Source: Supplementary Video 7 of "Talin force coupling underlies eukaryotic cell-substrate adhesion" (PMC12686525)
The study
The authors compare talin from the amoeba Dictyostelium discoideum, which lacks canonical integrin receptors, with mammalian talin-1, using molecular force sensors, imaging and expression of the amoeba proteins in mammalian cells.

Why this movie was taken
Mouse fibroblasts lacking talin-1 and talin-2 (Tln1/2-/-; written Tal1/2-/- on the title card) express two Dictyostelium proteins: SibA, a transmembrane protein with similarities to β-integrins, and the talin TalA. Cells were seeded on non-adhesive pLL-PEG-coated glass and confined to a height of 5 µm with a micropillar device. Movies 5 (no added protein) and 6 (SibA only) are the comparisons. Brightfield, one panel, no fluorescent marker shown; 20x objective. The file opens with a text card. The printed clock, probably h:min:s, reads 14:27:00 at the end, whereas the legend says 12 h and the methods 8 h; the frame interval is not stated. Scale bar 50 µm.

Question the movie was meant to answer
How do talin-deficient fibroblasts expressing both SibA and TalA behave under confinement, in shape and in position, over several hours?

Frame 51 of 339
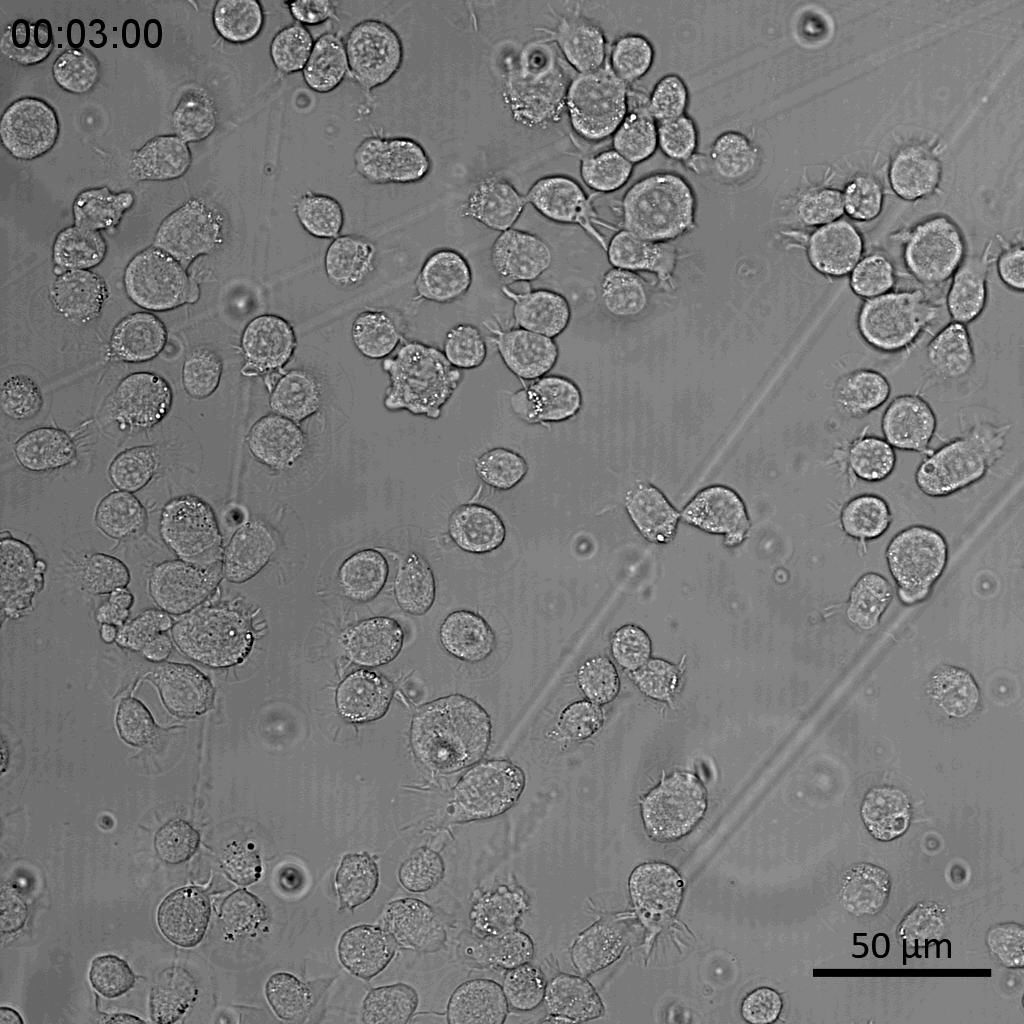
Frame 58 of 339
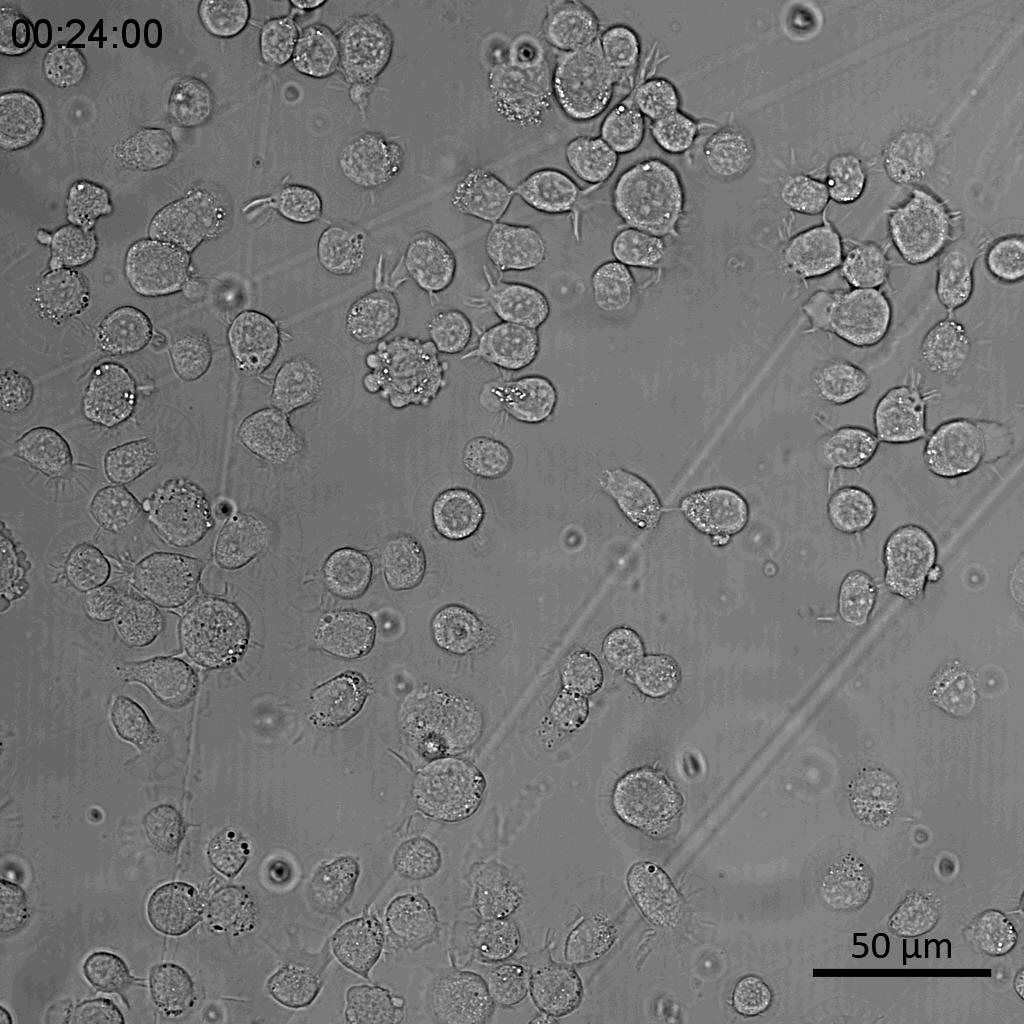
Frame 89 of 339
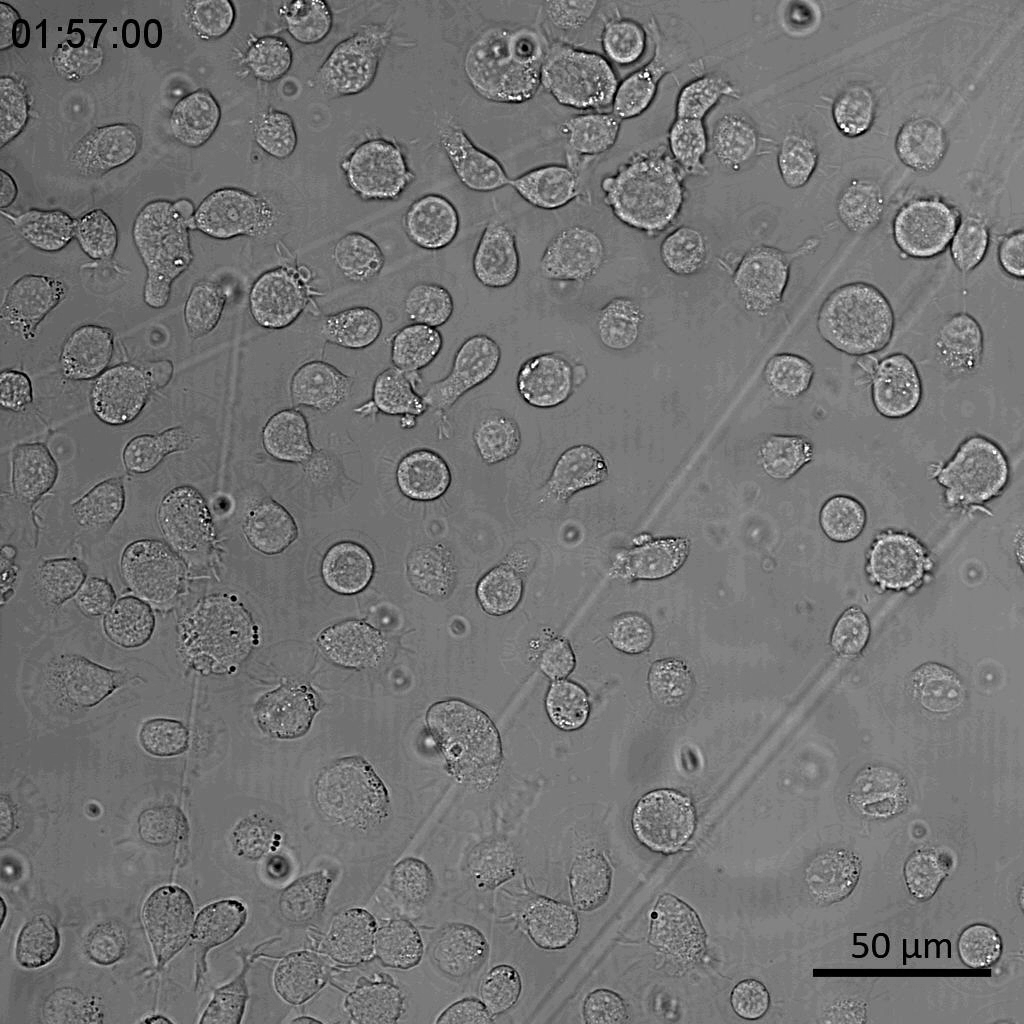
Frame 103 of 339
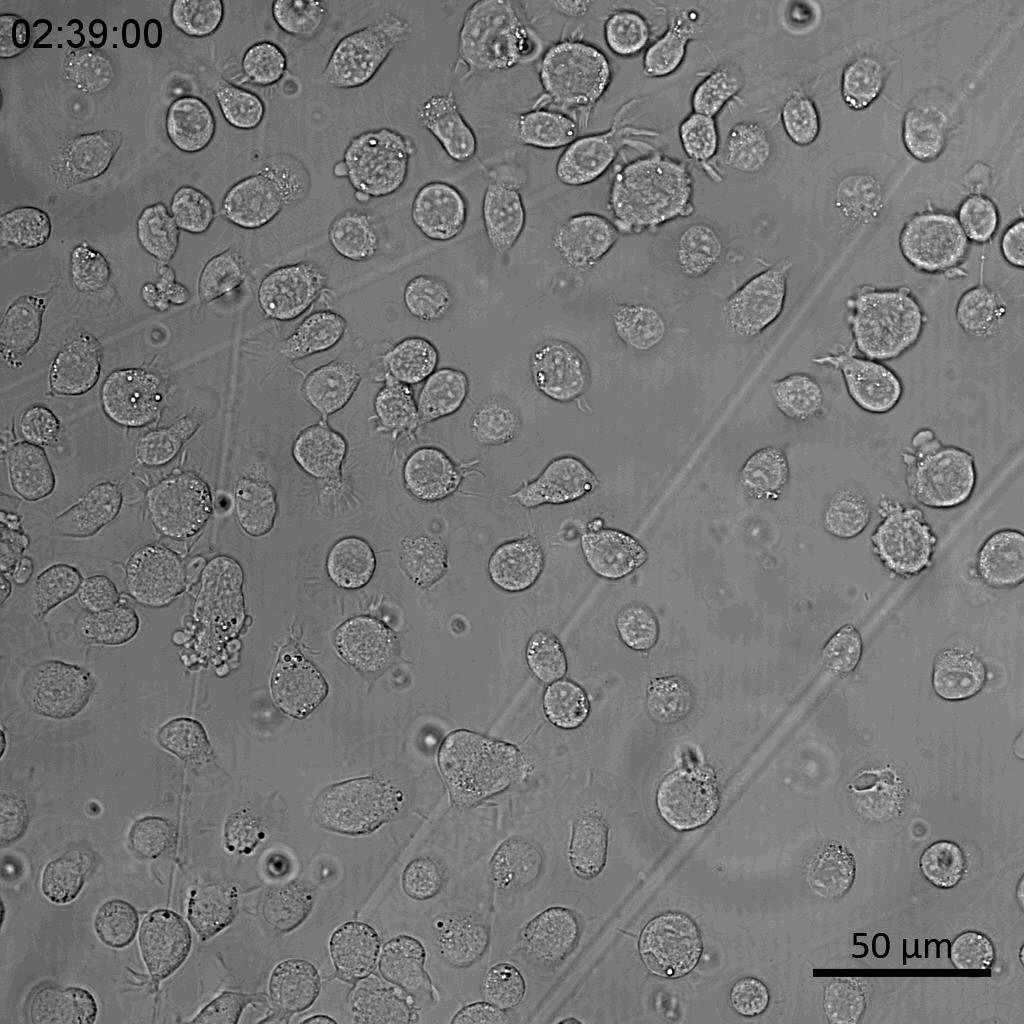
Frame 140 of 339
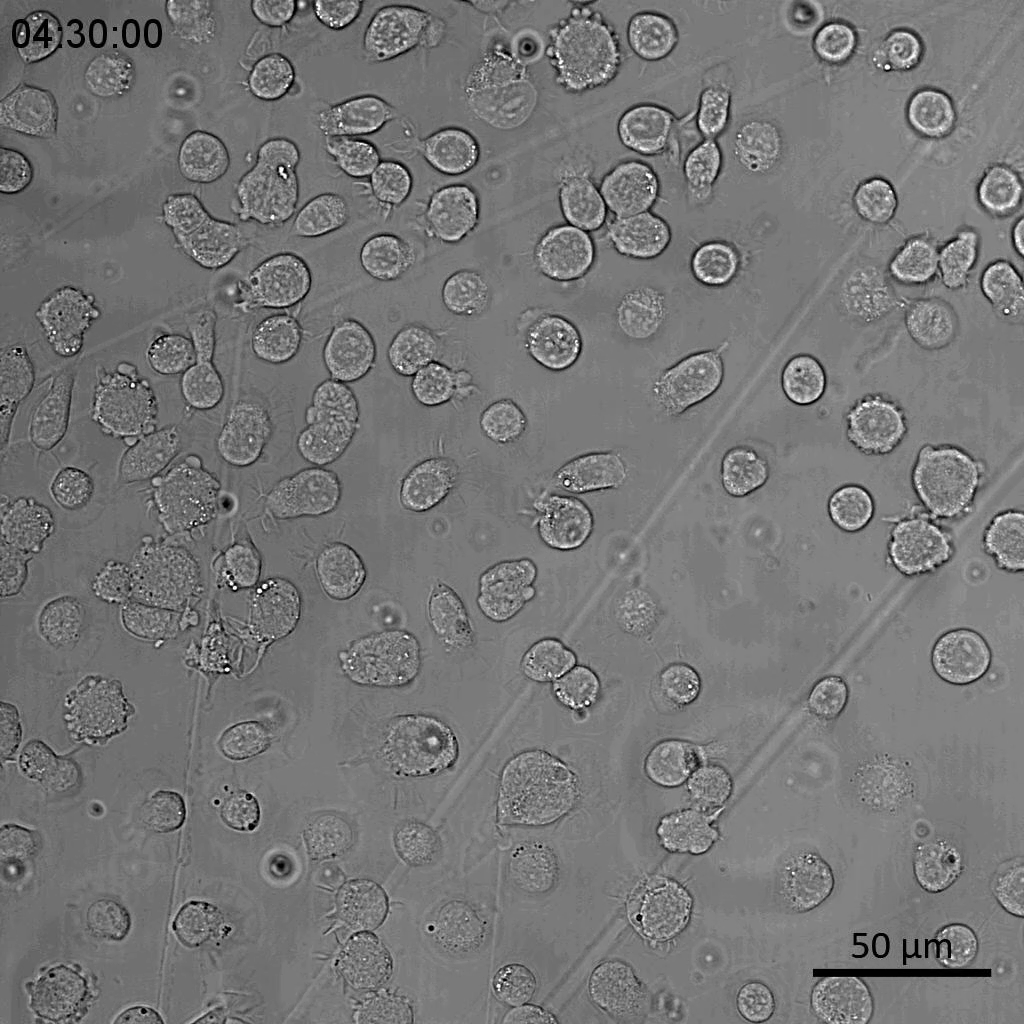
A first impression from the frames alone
Migration builds up over many hours instead of starting with confinement. Seen in the sampled tracking recorded in the summary: moves above 15 µm per hour were absent near 1-2 h, about a quarter of moves by 7-8 h and over a third by 13-14 h, with no such rise in the two control movies. Constant TalA plus confinement alone would not obviously predict such a delay. Inference: cells may deposit matrix, wear down or coat the PEG, slowly adapt their cortex, or slow cells may be lost by death.

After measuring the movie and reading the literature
Confined fibroblasts speed up only after several hours
In one movie, squeezed fibroblasts carrying two amoeba adhesion proteins moved only a little for about five hours, then most cells that could be followed throughout sped up by about half, a rise not seen without the two proteins and only very small with the receptor alone.

This rests on one movie of SibA+TalA cells, so whether it repeats is untested, and so is its cause.

Fibroblasts without talin cannot use their integrins and stay round. The amoeba receptor SibA together with the amoeba talin TalA lets them migrate when squeezed to 5 µm. The first reader thought this migration arrives late. In this movie it does.

I followed about 60-75 cells in each hour. In windows starting in the first five hours 0-9% of moves exceeded 15 µm. This reached 22% by 6-7 h and 29-36% from 8 to 13 h, then fell to 21% in the last hour. So the rise occurs over about 5-9 h and then levels off. The start is not silent: mean travel is about 6 µm/h, against 1.8 in SibA-only cells.

The boldest claim is that individual cells speed up. Of 22 tracks followed back through the film, 17 rose, from 5.9 to 9.6 µm/h on average; of 19 followed forward, 15 rose. At least seven tracks are shared. Slow cells disappearing is therefore not the main cause, although the pooled rise is larger than the paired one. Lone cells and all quadrants rise, and contrast does not predict speed.

I then ran the same paired test in the controls. Without added protein only 7 of 16 and 3 of 13 tracks rose, and the means fell. With SibA alone 49 of 71 and 35 of 50 rose, but by only 0.4-0.7 µm/h, about one tracking pixel. That small rise counts against a strict need for TalA, while fast moves stay almost absent there.

Why the delay is inference. The fastest late movers have mostly smooth fronts and spiky rears, suggesting drag on weak attachments. Cells settled for ten minutes only. Slow return of receptors or slow coating of the chamber would fit. Cells did not prefer ground used before, so trail-laying is not supported. TalA images at 0-6 h show no obvious increase. A chamber fault or slow cortical adaptation remain open.

The paper reports total displacement over 10 h, without an onset in the passages read. Its five example tracks hint at a late rise. The nearest outside paper opened, on stable-bleb cells, describes a far quicker switch. What is left as new is the time course. Replotting the authors' 228 tracks against time would be the quickest test; fresh cells in an aged chamber would separate cell from dish.

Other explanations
Loss of slow cells: rejected as main cause, since tracked cells rise themselves. Early speed of cells later lost (6.3, 6.7, 7.6 µm/h by length of tracking) is no lower than that of cells kept 14 h (5.9), but loss of track is not the same as death. Yet the paired gain (about 1.6-fold) is smaller than the pooled gain (about 1.9-fold), so a change in which cells are sampled may add to it.
Crowding: unlikely; lone cells rise as much and neighbour distance has no effect; covered area rises only from 0.30 to 0.36.
Contrast or focus: unlikely; edge signal rises 8.0 to 10.9 but does not predict speed, and Movie 5 gains contrast while slowing.
Drift or flow: rejected.
Chamber peculiarity (height relaxing, warming, choice of field): about 30%; one movie per condition. Lone-cell area did not shrink (203 to 222 µm²), weakly against height release.
Slow cortical or myosin adaptation common to all cells: about 20%; the small SibA-only rise favours it, the fall in Movie 5 opposes it.
TalA amount rising: less likely (about 10%); expression is stable and TalA images at 0-6 h under confinement show no obvious increase by eye.
Clock error: legend, cards and methods disagree (12, 14, 8 h); a uniform error would change the hours, not the rise.

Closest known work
PMC12686525 (source, opened): same cells and assay, total migration increased. New here: the time course.
PMC4328143 (Ruprecht 2015, passages opened), nearest outside paper: LPA or confinement switches zebrafish progenitors to stable-bleb motility, with percent polarised plotted over time. Same: a switch to amoeboid motility under confinement. Differs: polarisation scored 10 min after LPA, speeds of µm per minute, blebs, no talin.
PMC10729874 (passages opened): confinement primes cancer cells, which keep their speed on exit. Differs: collagen tracks and memory, not delayed onset.
PMC12019219 (passages opened): friction-dependent migration without focal adhesions. Differs: Walker cells, no slow rise in the passages read.
PMC8983651 (search result only): trypsin degrades surface proteins; a lead only. Liu et al. 2015 (cited in the source's review file) was not found in the search, so a similar time course there is not excluded.

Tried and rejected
Whole-cell segmentation merged neighbours and was dropped; replaced by detection plus patch tracking. Selective loss: rejected as main cause. Crowding, contrast, region: rejected. Local conditioning: speed against past occupancy gave rho 0.03-0.05, not significant; movers ended on less-used ground at 5-8 and 8-11 h (p = 0.009, 0.007), no difference later. Straightness as the source: not supported. My earlier statement that SibA-only cells are flat was too strong: paired tracking finds a small rise. Literature searches for delayed onset, PEG conditioning and receptor recovery found no matching report.

